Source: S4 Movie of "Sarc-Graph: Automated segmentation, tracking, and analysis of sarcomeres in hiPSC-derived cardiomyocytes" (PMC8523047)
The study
The authors present software that finds z-discs and sarcomeres in fluorescence movies of beating human stem cell-derived cardiomyocytes, follows them over time and measures contraction.

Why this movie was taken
It is one of five experimental test movies, chosen for its substantial background signal. It shows a monolayer on fibronectin-coated glass, electrically paced at 1 Hz and filmed at 30 frames per second. Z-discs are labelled by lentiviral actinin-2 fused to GFP or mApple (which one is not stated), shown in grey. Left: the image with tracked sarcomeres as dots, coloured by contraction level (blue relaxed, red most contracted), and a white outline with crossed lines, a schematic of the average deformation of the tracked population. Top right: average principal stretches, λ1 (the smaller) and λ2; 1 means no change from the reference frame. Bottom right: normalized sarcomere length, (length − mean)/mean; grey individual traces, black average. Red dots on the plots mark the current frame. The plots' horizontal axes are in frames; no scale bar.

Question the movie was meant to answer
How do individual sarcomeres and the tracked population as a whole deform over time, in what direction and how uniformly?

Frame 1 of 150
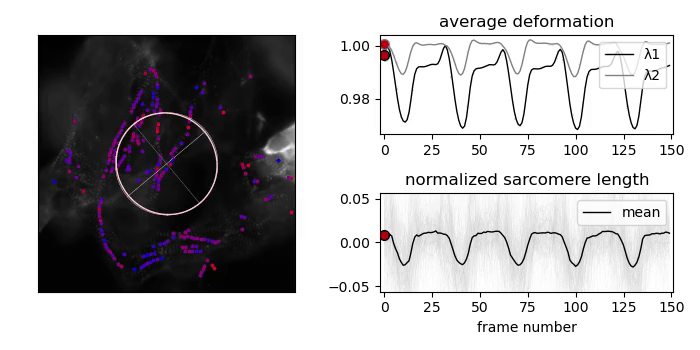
These are human stem cell-derived cardiomyocytes, whose myofibrils are chains of sarcomeres, each spanning the distance between two z-discs labelled here by actinin-2. In cardiomyocytes generally, a pacing pulse depolarises the membrane and calcium enters, triggering further release from the sarcoplasmic reticulum. Calcium binding to troponin lets myosin pull actin inward, drawing the z-discs together; calcium removal then allows re-lengthening. Calcium and voltage are not imaged, so z-disc spacing is the readout. The experiment asks how uniformly sarcomeres shorten at 1 Hz, and how differently oriented myofibrils add up to a net deformation.

The population as a whole is close to its resting length, but a beat is probably already starting inside it. Mean length is about 0.8% above average and both principal stretches are near 1, yet a short run in the upper interior and several sarcomeres beside the bright cell are contracted, while the left part of the lower crosswise bundle is clearly long. Early or stronger units may be stretching others, so that shortening and lengthening cancel in the mean. Tracked sarcomeres form a curved chain along one side, the crosswise bundle below and shorter, differently angled runs between, so their pulls should partly oppose or redirect one another. Weak z-disc signal over the hazy background probably adds tracking error. The very bright cell at the edge, with few tracked sarcomeres, may hold much actinin outside z-discs.

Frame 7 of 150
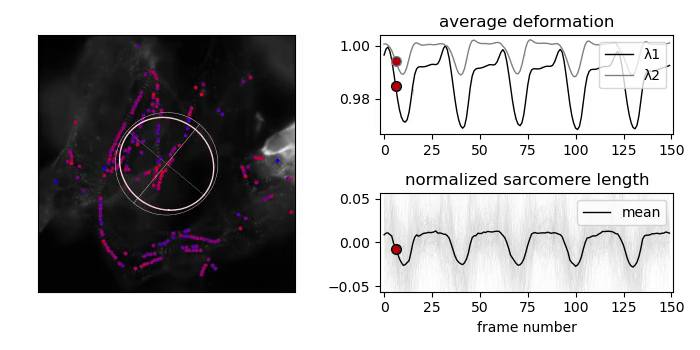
The first beat moves from internal stretch to shared shortening. Over the first three or four frames the left lower bundle is pulled out furthest, along with the top of the upper interior array, while the short upper interior run and sarcomeres beside the bright cell stay contracted. Mean length barely changes, as λ1 rises to nearly 1.000. Earlier or stronger units are probably stretching later or weaker ones. The lower interior run then shortens, the side chain follows, and the bundle is pulled back toward its average length, so that over frames 4–7 (about 0.1 s) mean length drops from about 1% above average to almost 1% below. That speed fits actin–myosin sliding as calcium rises after a pacing pulse, though neither pulse nor calcium is visible here.

λ1 has fallen to about 0.985 and λ2 to about 0.994, so the population shrinks along both principal axes, but unequally. Differently oriented myofibrils probably share the load this way, rather than the cells narrowing one way and bulging the other. The principal axes swing while deformation is nearly zero, when direction means little.

The short upper interior run and a pair outside the main arrays, contracted a few frames earlier, now lengthen. Later-contracting neighbours are probably pulling these early units back out, although tracking error over the haze could look similar.

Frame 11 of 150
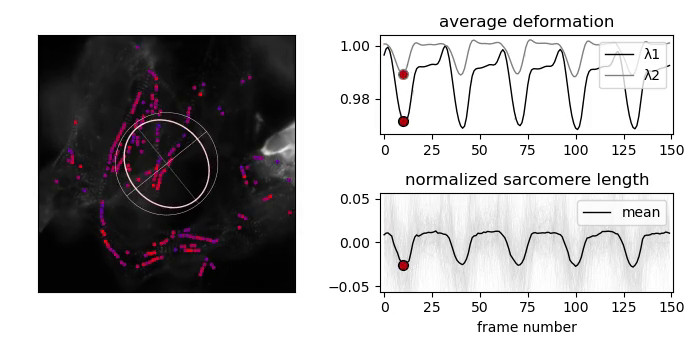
The sarcomeres have reached, or almost reached, peak contraction, about a quarter of a second after shortening began. Mean length falls from almost 1% to about 2.7% below average, and λ1 takes smaller steps each frame as it nears 0.971. Active force is probably coming into balance with the load from adhesions to stiff glass, neighbouring cells and stretched titin, while calcium may already be falling.

λ2 levels off near 0.989, so the population shrinks along both axes, but more than twice as much along λ1. That axis now settles obliquely, between the steep upper side chain and the flatter lower bundle, as expected when differently angled myofibrils are averaged.

Contraction deepens in the side chain, lower bundle and part of the interior, yet it is not uniform. Sarcomeres at the side chain's bend become longer than at the start of the beat while the arrays on either side tighten, so they may be weaker units pulled out by their neighbours, though tracking error remains possible. The short upper interior run, which contracted first, has only come back to about its average length beside strongly shortened neighbours. It has more likely been re-stretched by them than failed to contract.

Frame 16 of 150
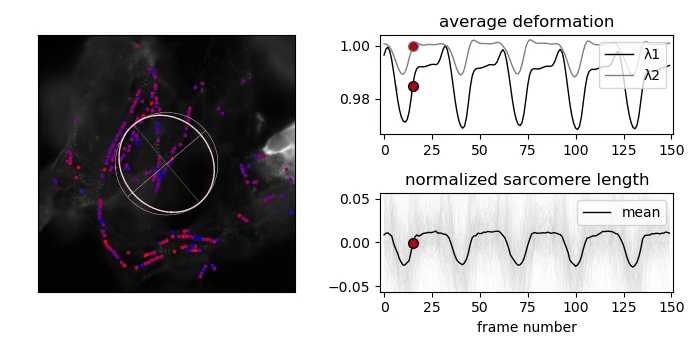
The sarcomeres have switched from contraction to relaxation and are about two-thirds of the way back to resting length. Mean length stays at its minimum through frame 12, rises slowly for two frames, then jumps from about −2% to nearly 0 in the last two. As calcium is probably pumped back into the sarcoplasmic reticulum and crossbridges detach, stretched adhesions, neighbours and compressed titin can pull the z-discs apart. In isolated myofibrils, a slow phase likewise gives way to rapid, uneven lengthening, started when a few weaker sarcomeres suddenly give (PMC7932984).

Recovery is uneven by direction: λ2 is already back at about 1.000, while λ1 has reached only 0.985, so the remaining shortening is almost all along the oblique axis.

Sarcomeres also release out of step. Much of the interior run and parts of the lower bundle are now long, beside bundle neighbours still strongly shortened. The stretched sarcomeres at the side chain's bend have barely begun to shorten back, although the population has largely lengthened. The lower side chain and left bundle are still contracted at this point, so they may still be holding the bend out; delayed activation or tracking error could also explain it.

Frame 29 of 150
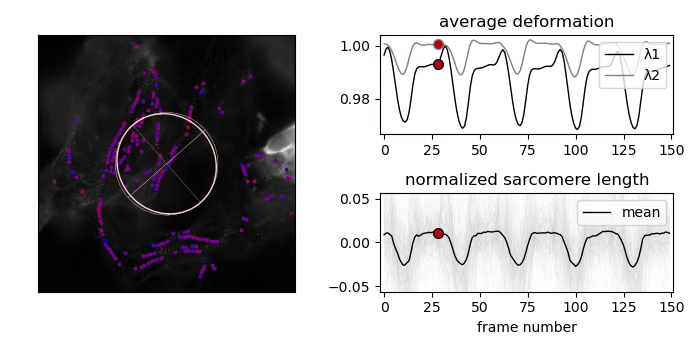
The sarcomeres finish relaxing and settle into the rest phase between beats. Mean length rises from near 0 to almost 1% above average by frame 18, within 0.1 s, then stays nearly flat for about a third of a second. Calcium has probably fallen low enough to leave few crossbridges attached, with titin and surrounding tension setting length.

The uneven release is temporary: the lower bundle is still mixed at frame 18 but nearly uniform by frame 20. Disparities that fade this quickly fit sarcomeres leaving contraction at different times better than fixed length differences. Scattered outliers away from the main arrays still fluctuate, probably partly from tracking error.

λ2 stays near 1.000, but λ1 pauses around 0.992–0.993 although mean length has recovered. The earlier note's “remaining shortening” therefore need not all be residual contraction: the reference may capture a different point in the cycle, when some differently angled sarcomeres were longer or shorter. Slow recoil of neighbouring cells is another possibility.

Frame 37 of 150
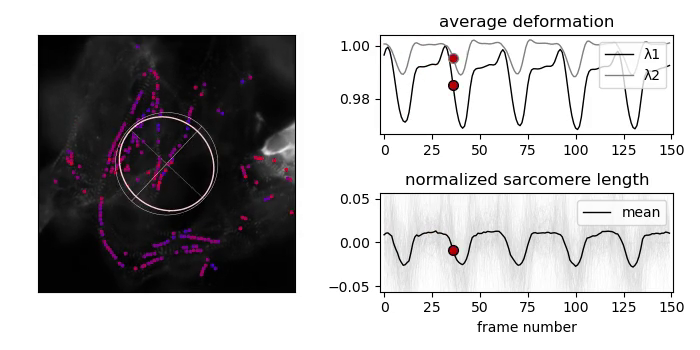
The second beat begins with sarcomeres pulling on one another before they shorten together. By frame 32 a short interior run and sarcomeres beside the bright cell have shortened, while the left part of the lower bundle and the upper interior run have lengthened. Mean length barely changes, so early or stronger units are probably stretching later or weaker ones through shared myofibrils and cell junctions. The lower interior run shortens from frame 34 and the stretched bundle is pulled back by frame 37, as mean length falls to about −0.9%.

λ1 climbs from 0.993 to 1.000 during this tug-of-war, then drops to 0.985 as λ2 reaches 0.995. Both match frame 7, exactly one pacing period earlier, and similar λ1 peaks precede every plotted beat, which argues against tracking noise alone.

Frame 33 shows essentially no deformation, so it is probably the reference. The earlier λ1 deficit at rest therefore most likely reflects a reference taken during this onset stretch, not residual contraction or slow recoil.

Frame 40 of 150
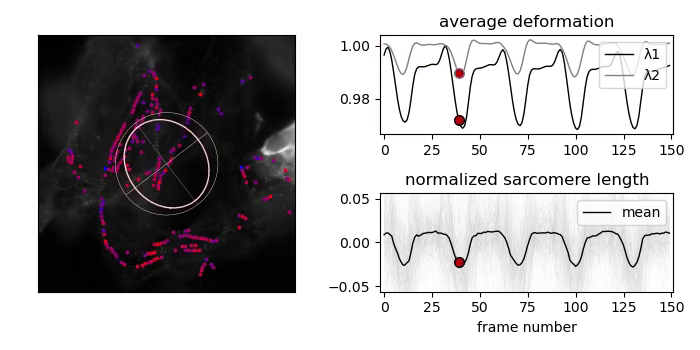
The sarcomeres approach their second contraction peak, and shortening is slowing as active force probably comes closer to balancing the load. Mean length falls from −0.9% to −2.3%, but its steps shrink from about 0.7 to 0.2 percentage points per frame. λ1 reaches 0.972 and λ2 about 0.990, with the λ1 minimum still a frame or two away.

The lower bundle, stretched at the start of this beat, now shortens strongly, and the main shortening axis rotates by roughly 10° toward its flatter orientation. The net direction therefore seems to depend on which myofibrils are contributing most, although the average cannot prove the bundle alone turns it.

Sarcomeres at the side chain's bend again lengthen while their neighbours shorten. Recurrence in the same place favours weaker or overloaded units over random tracking error, though a fixed local tracking bias could also recur. The short upper interior run is also relatively long again, but it contracted first in this beat, so here re-stretch by later neighbours is more likely than weakness. A few sarcomeres beside the bright cell, short at frame 37, are long by frame 40; they too may be releasing early or being stretched.

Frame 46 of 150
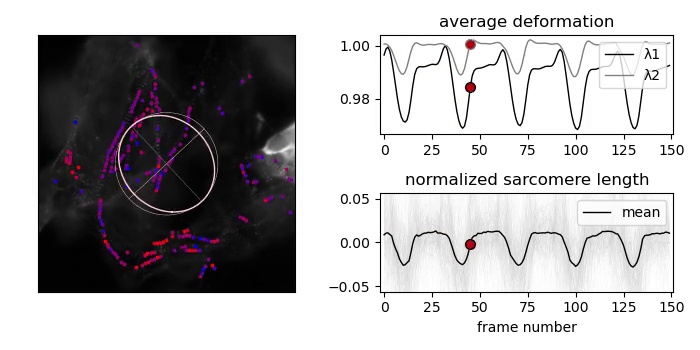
The sarcomeres pass their second peak and enter rapid relaxation, probably because falling calcium lets crossbridges detach faster than they re-form, so recoil wins. Mean length bottoms at about −2.6% at frame 42 with λ1 at 0.969. It then rises in growing steps, roughly 0.2 to 1 percentage point per frame, to near −0.2%.

The tissue again recovers unevenly by direction. By frame 44 λ2 has regained about half its loss, but λ1 under a fifth. By frame 46 λ2 is back at 1.000 with λ1 near 0.984, almost exactly as at frame 16, one period earlier. The main shortening axis also turns several degrees steeper. The lower bundle does not lead this turn, because sarcomeres beside the bright cell, the interior and the upper side chain lengthen first, while the bundle's left part stays strongly short and only its right part has begun to let go.

Within that bundle, long sarcomeres therefore sit beside strongly shortened ones, while much of the side chain and interior run has eased. This repeats the first beat's staggered release, so fixed differences in relaxation timing or load are more likely than random tracking error.

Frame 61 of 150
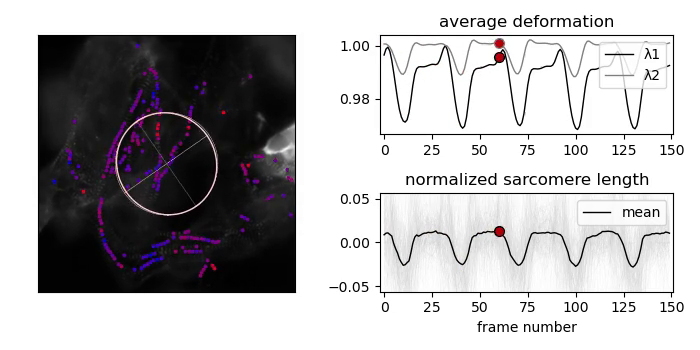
The sarcomeres finish relaxing, rest, and then start the third beat with another internal tug-of-war. Mean length recovers to about 0.7% above average by frame 49 and levels near 1.2% by frame 53. The lower bundle's left part is the last to let go: it is still short at frame 49 and matches its neighbours by about frame 51, within 0.2 s of frame 46, again pointing to staggered release rather than lasting length differences. λ1 creeps only from about 0.991 to 0.993 through frame 59, the same resting offset as before, which supports a reference taken at beat onset.

Between frames 59 and 61 a short interior run and a few sarcomeres beside the bright cell shorten, while the left lower bundle and the upper end of the interior array lengthen. Mean length stays flat, so shortening and stretch nearly cancel, as λ1 rises to about 0.996. The same regions took the same roles around frame 32, so earlier activation or greater strength at fixed sites is probable; without calcium or voltage imaging, these cannot be separated.

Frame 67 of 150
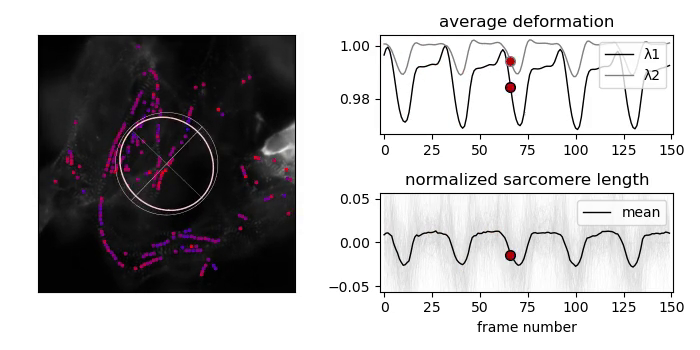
The third beat moves from internal tug-of-war to shared shortening, as later or weaker sarcomeres probably gain enough force to pull back. The left lower bundle is stretched most around frame 63, as λ1 peaks near 0.999, almost the reference state one period earlier. The lower interior run is already shortening by then; the bundle stays long until about frame 65 and is pulled back only to about its average length by frame 67. Mean length slips from 1.2% to 0.5% above average by frame 64, then falls faster to about −1.4%.

The short upper interior run, contracted through frame 63, re-lengthens while the population shortens. Its crossbridges may still be active but overpowered by later-contracting neighbours; early deactivation is less likely so soon into the beat.

λ1 reaches about 0.985 and λ2 0.994, nearly repeating frames 7 and 37. From frame 65, the main shortening axis turns roughly 10° flatter as the bundle shortens, supporting the earlier idea that its recruitment helps set net direction.

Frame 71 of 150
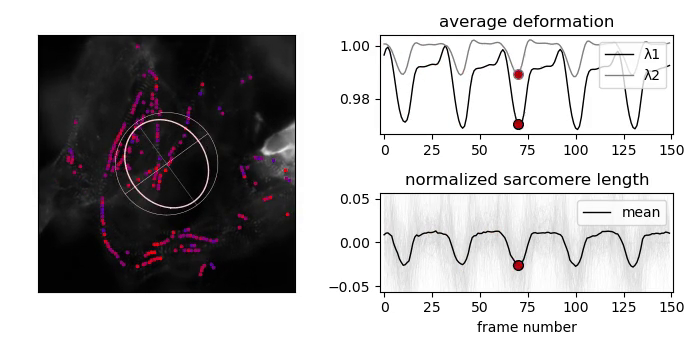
The sarcomeres reach their third contraction peak, where active force probably comes close to balancing the load from adhesions, neighbouring cells and titin. Mean length falls from −1.4% to about −2.6%, and λ1 from 0.985 to 0.970, its steps shrinking from roughly 0.005 to 0.0015 per frame. λ2 has already levelled at 0.989 by frame 70, while λ1 still edges down. All three λ1 minima lie within about 0.002, so paced output is stable even though individual sarcomeres differ.

The left lower bundle, stretched at onset, is now among the most shortened regions, ahead of the bundle's right part, and the main shortening axis turns about another 10° flatter. This again fits the bundle's late contribution helping to steer net deformation.

Sarcomeres at the side chain's bend, lengthened as shared shortening began, stay long through the peak as the upper chain and bundle tighten on either side. A third recurrence there strengthens the case for weaker or overloaded units, although a local tracking bias tied to motion remains possible.

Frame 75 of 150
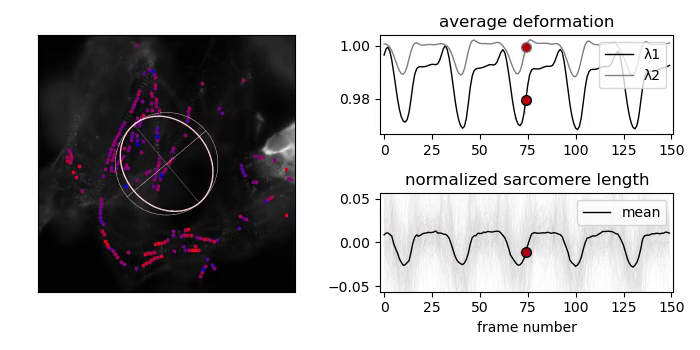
The sarcomeres pass from peak contraction into accelerating relaxation, probably as falling calcium lets crossbridges detach and load from neighbours, adhesions and titin re-extends them. Mean length holds near −2.6% through frame 72, then rises in growing steps to about −1.1%. The population lets go direction by direction: λ2 is already rising while λ1 reaches its minimum of about 0.970 at frame 72, and by frame 75 λ2 is almost back at 1.000 with λ1 only near 0.980.

The interior run, several sarcomeres beside the bright cell and much of the upper side chain lengthen, while the lower bundle stays short and its right part shortens further. The bundle, stretched at onset, is thus also late to release. Late activation or slower relaxation could explain this, and bundle sarcomeres that are still active may keep shortening as opposing units soften.

The main shortening axis turns a few degrees steeper although the bundle remains short, so this turn again comes from release elsewhere rather than from the bundle letting go.

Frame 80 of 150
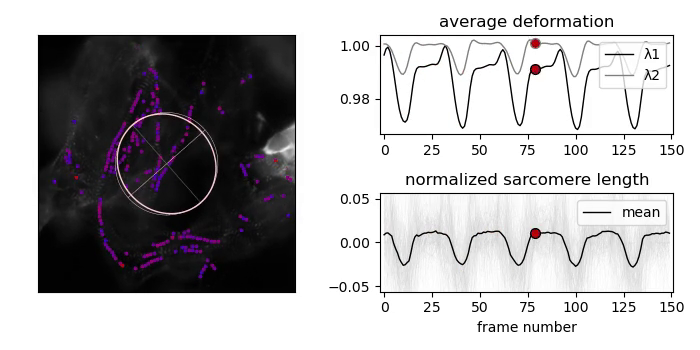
The sarcomeres complete relaxation and enter the third rest phase, probably as the last crossbridges detach and elastic tension restores z-disc spacing. Mean length climbs from −1.1% to about 0.9% above average by frame 78, roughly 0.1 s, then flattens near 1.0%.

The lower bundle releases in pieces. Some sarcomeres in its middle and right part lengthen by frames 76–77, while much of the left part stays short; the mismatch has largely faded by frame 79. The left part was also stretched at beat onset, so its late shortening and late release together suggest a delayed cycle, though slower relaxation remains possible.

λ2 briefly overshoots to about 1.002 around frames 77–78, when the lower interior run is also long, then eases to 1.001. Similar overshoots follow the other beats. Sarcomeres that let go early are probably stretched past rest by those still contracting, until these release too. λ1 rises quickly to about 0.991 and levels off at its usual resting offset.

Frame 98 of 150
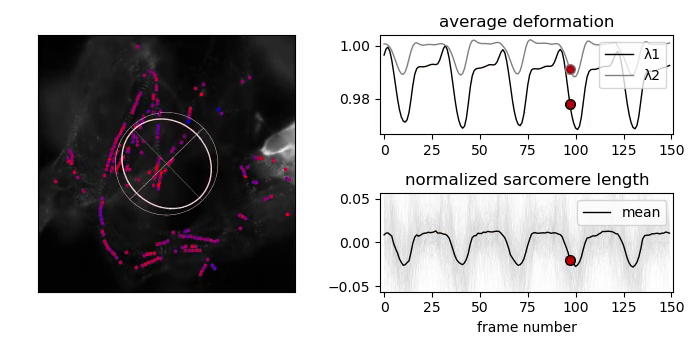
The sarcomeres rest for about a third of a second, then enter the fourth beat through the same internal tug-of-war. Through frame 89, mean length holds near 1% above average and λ1 creeps only from 0.991 to 0.993. By frame 92 the short interior run and sarcomeres beside the bright cell have shortened, while the left lower bundle and upper interior end are stretched, so mean length barely moves as λ1 reaches about 0.998.

The late units then join in. The left bundle is still partly long at frame 95 but short by frame 98, while mean length falls from about 0 to −2.0%, λ1 to 0.978 and λ2 to 0.991. The main shortening axis again turns roughly 10° flatter.

In other stem cell-derived monolayers, excitation usually crosses a few cells in milliseconds, well under one frame. Slow conduction alone therefore poorly explains the bundle's lag; local differences in calcium release, force development or load are more likely.

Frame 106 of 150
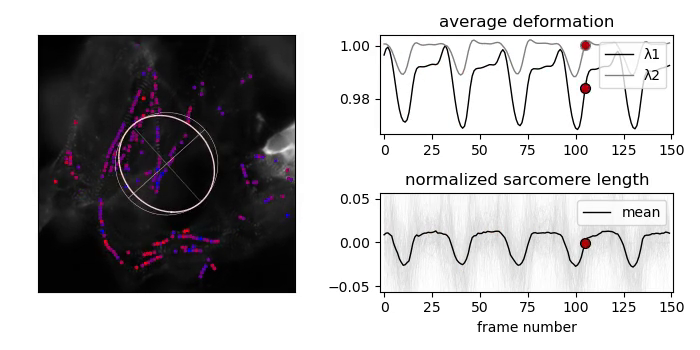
The sarcomeres pass through their fourth peak and release largely in the order they were recruited. Mean length bottoms near −2.8% at frame 101 and λ1 at about 0.968 a frame later. Both then recover in growing steps to about −0.1% and 0.984 as crossbridges probably detach faster than they re-form. λ2 again turns first and is already back at 1.000.

Several sarcomeres beside the bright cell, among the first to shorten, lengthen by frames 102–103, while the mean is still near its minimum. The lower interior run follows by frames 105–106. The lower bundle is then split: sarcomeres in its middle and right part are long, but much of its left part, stretched at onset, stays strongly shortened. This first-in, first-out order favours a shifted activation cycle over slow relaxation alone, though load could also shape it. A small outlying group beyond the side chain breaks the pattern: it shortened well before the left bundle yet is also still short at frame 106, so contraction probably lasts longer at some sites as well as starting at different times.

The main shortening axis flattens by about 10° up to the peak, then turns back a few degrees as the bundle begins to break up. Interior release probably contributes too, since a similar turn came before bundle release in the third beat.

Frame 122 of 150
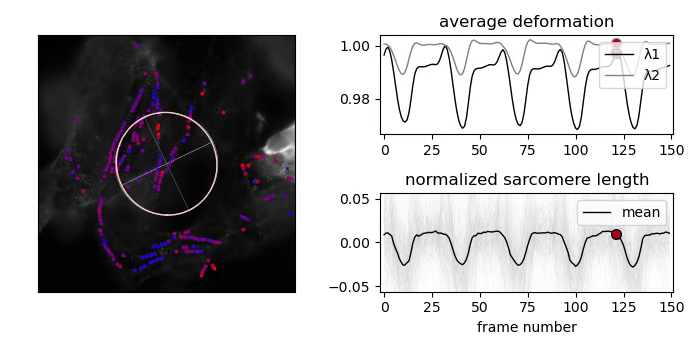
The sarcomeres finish their fourth relaxation, rest, and enter the fifth beat through the same tug-of-war. The bundle's left part, last to let go, is only mildly short by frame 109 and matches its neighbours by frame 111. Mean length recovers more gradually than after the second and third beats, much as it did after the first, from about −0.1% to 0.6% by frame 109 and 1.2% by frame 115. λ1 meanwhile stays near 0.991–0.993, so this tail hardly changes net deformation; slow elastic recoil, a few lingering crossbridges or tracking drift could explain it.

Between frames 119 and 122, the short interior run and sarcomeres beside the bright cell shorten, while the left bundle and upper interior array lengthen past rest. Sarcomeres cannot actively lengthen, so earlier or stronger units are probably pulling these out. λ1 rises to about 0.997 as mean length slips to only about 1.0%. Because the bundle starts from near-uniform rest, its stretch reflects unequal activation or strength, not incomplete relaxation.

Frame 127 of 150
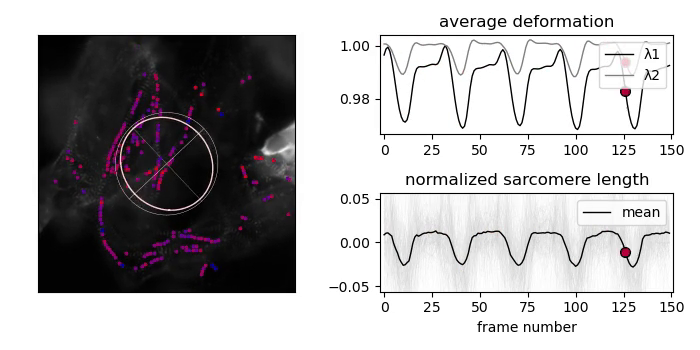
The fifth beat shifts from internal stretch to shared shortening, probably because late or weaker sarcomeres now develop enough force to resist their neighbours. Within the upper interior array, two groups exchange roles: the short run that contracted first re-lengthens from frame 124 to 126, while the stretched sarcomeres above it shorten. They lie roughly in line, so the swap fits units pulling on each other in series, although the images cannot prove they share a myofibril.

The lower interior run is strongly short by frame 125. The left lower bundle is still long then and shortens clearly only over frames 126–127. Mean length falls in growing steps, from about 0.9% to −1.1%, as probably more units shorten and fewer give way. λ1 drops from its 0.998 onset peak to about 0.983, and λ2 to 0.994.

The main shortening axis flattens a few degrees after frame 125 as the bundle joins in, again consistent with its late recruitment helping to steer net deformation. One pair below the bundle goes from short to long, as a pair outside the main arrays did in the first beat; passive stretch is possible, but so is tracking error.

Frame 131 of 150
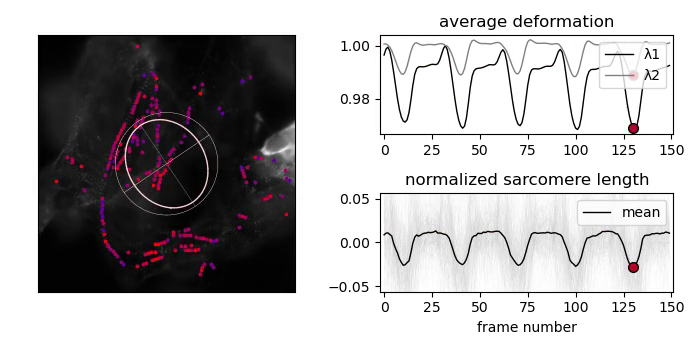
The sarcomeres reach their fifth contraction peak, where active force probably nearly balances the load from adhesions, neighbouring cells and titin. Mean length falls from −1.1% to about −2.9%, in steps that shrink from roughly 0.8 to 0.1 percentage points per frame. λ1 drops from 0.983 to 0.969 and λ2 levels near 0.989. All five λ1 minima lie within about 0.003, so paced output shows no run-down over these beats.

The left lower bundle, stretched at onset, is now among the most shortened regions, and the upper side chain tightens too. The main shortening axis flattens by roughly another 10°, again consistent with late bundle recruitment. The side chain's bend stays long between them, as in earlier beats, favouring a weak or overloaded site, although local tracking bias remains possible.

Several sarcomeres beside the bright cell, short at frame 127, are already lengthening while the population still shortens. They may be deactivating early or being pulled out by later units. The pair stretched below the bundle only begins to shorten back. It was short at the start of this beat, so it behaves more like an early unit pulled out by its neighbours than a late one, but tracking error is possible.

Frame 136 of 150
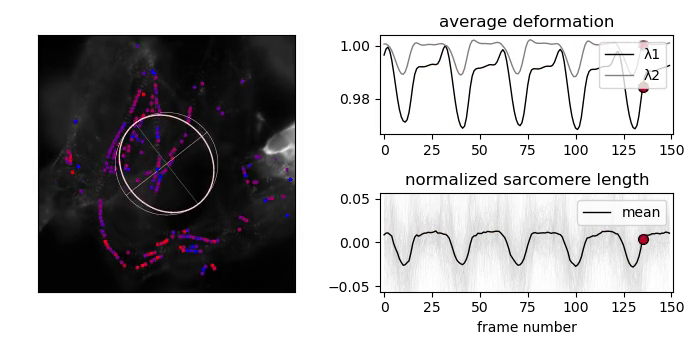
The sarcomeres leave their fifth peak and enter accelerating relaxation, probably as falling calcium lets crossbridges detach faster than they re-form. Mean length rises from about −2.9% to +0.4%, in steps that grow from roughly 0.2 to 1.2 percentage points per frame. λ2 is already rising while λ1 reaches its minimum at frame 132, and by frame 136 λ2 is back at 1.000 with λ1 only near 0.984.

Release again largely follows recruitment. Sarcomeres beside the bright cell are long by frame 133, and the interior runs lengthen over frames 134–136. The lower bundle's middle begins to let go at frames 134–135 and its right part by frame 136, but its left part stays strongly short. Mean length therefore looks nearly recovered partly because early-released, probably stretched sarcomeres offset late ones.

The stretched sarcomeres at the side chain's bend start to shorten back as the population lengthens, but are not yet at their resting length while the lower side chain and left bundle still pull. At the bend's lower end a few units are short only briefly, around frames 133–135, and then lengthen. Weak units recoiling as their neighbours' pull fades would explain this, though delayed activation or tracking bias could too.

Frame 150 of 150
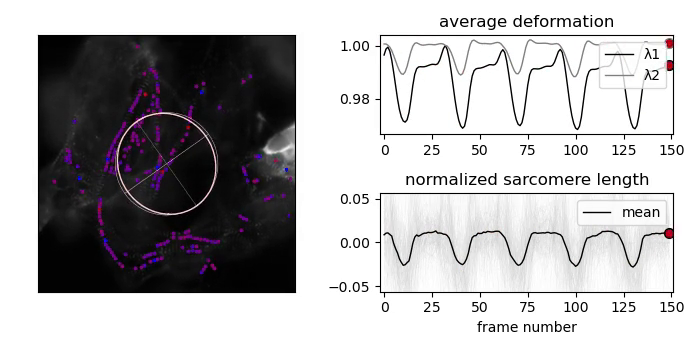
The sarcomeres complete their fifth relaxation and return to rest, probably as the last crossbridges detach and elastic tension restores z-disc spacing. Mean length reaches about 0.8% above average by frame 138, then creeps to 1.0%. λ2 again rises slightly above 1.001 as λ1 climbs to about 0.990. At frame 138 the left lower bundle is still short beside long neighbours, but by frame 141 they match, so the last units release about 0.3 s after the first, which were already lengthening beside the bright cell near the peak.

The population then stays quiet, with λ1 creeping to its usual 0.993. At frames 149–150 the left bundle begins to lengthen slightly, at the same phase as in the earlier beats, so this is probably the start of the next tug-of-war; the movie ends before a sixth beat develops.

Measured from this rest state, each beat shortens the population by roughly 2.4% along λ1 and 1.2% along λ2; the larger contrast in the plotted values partly reflects a reference taken during an onset stretch. Contraction is repeatable and directional, while individual sarcomeres remain staggered.

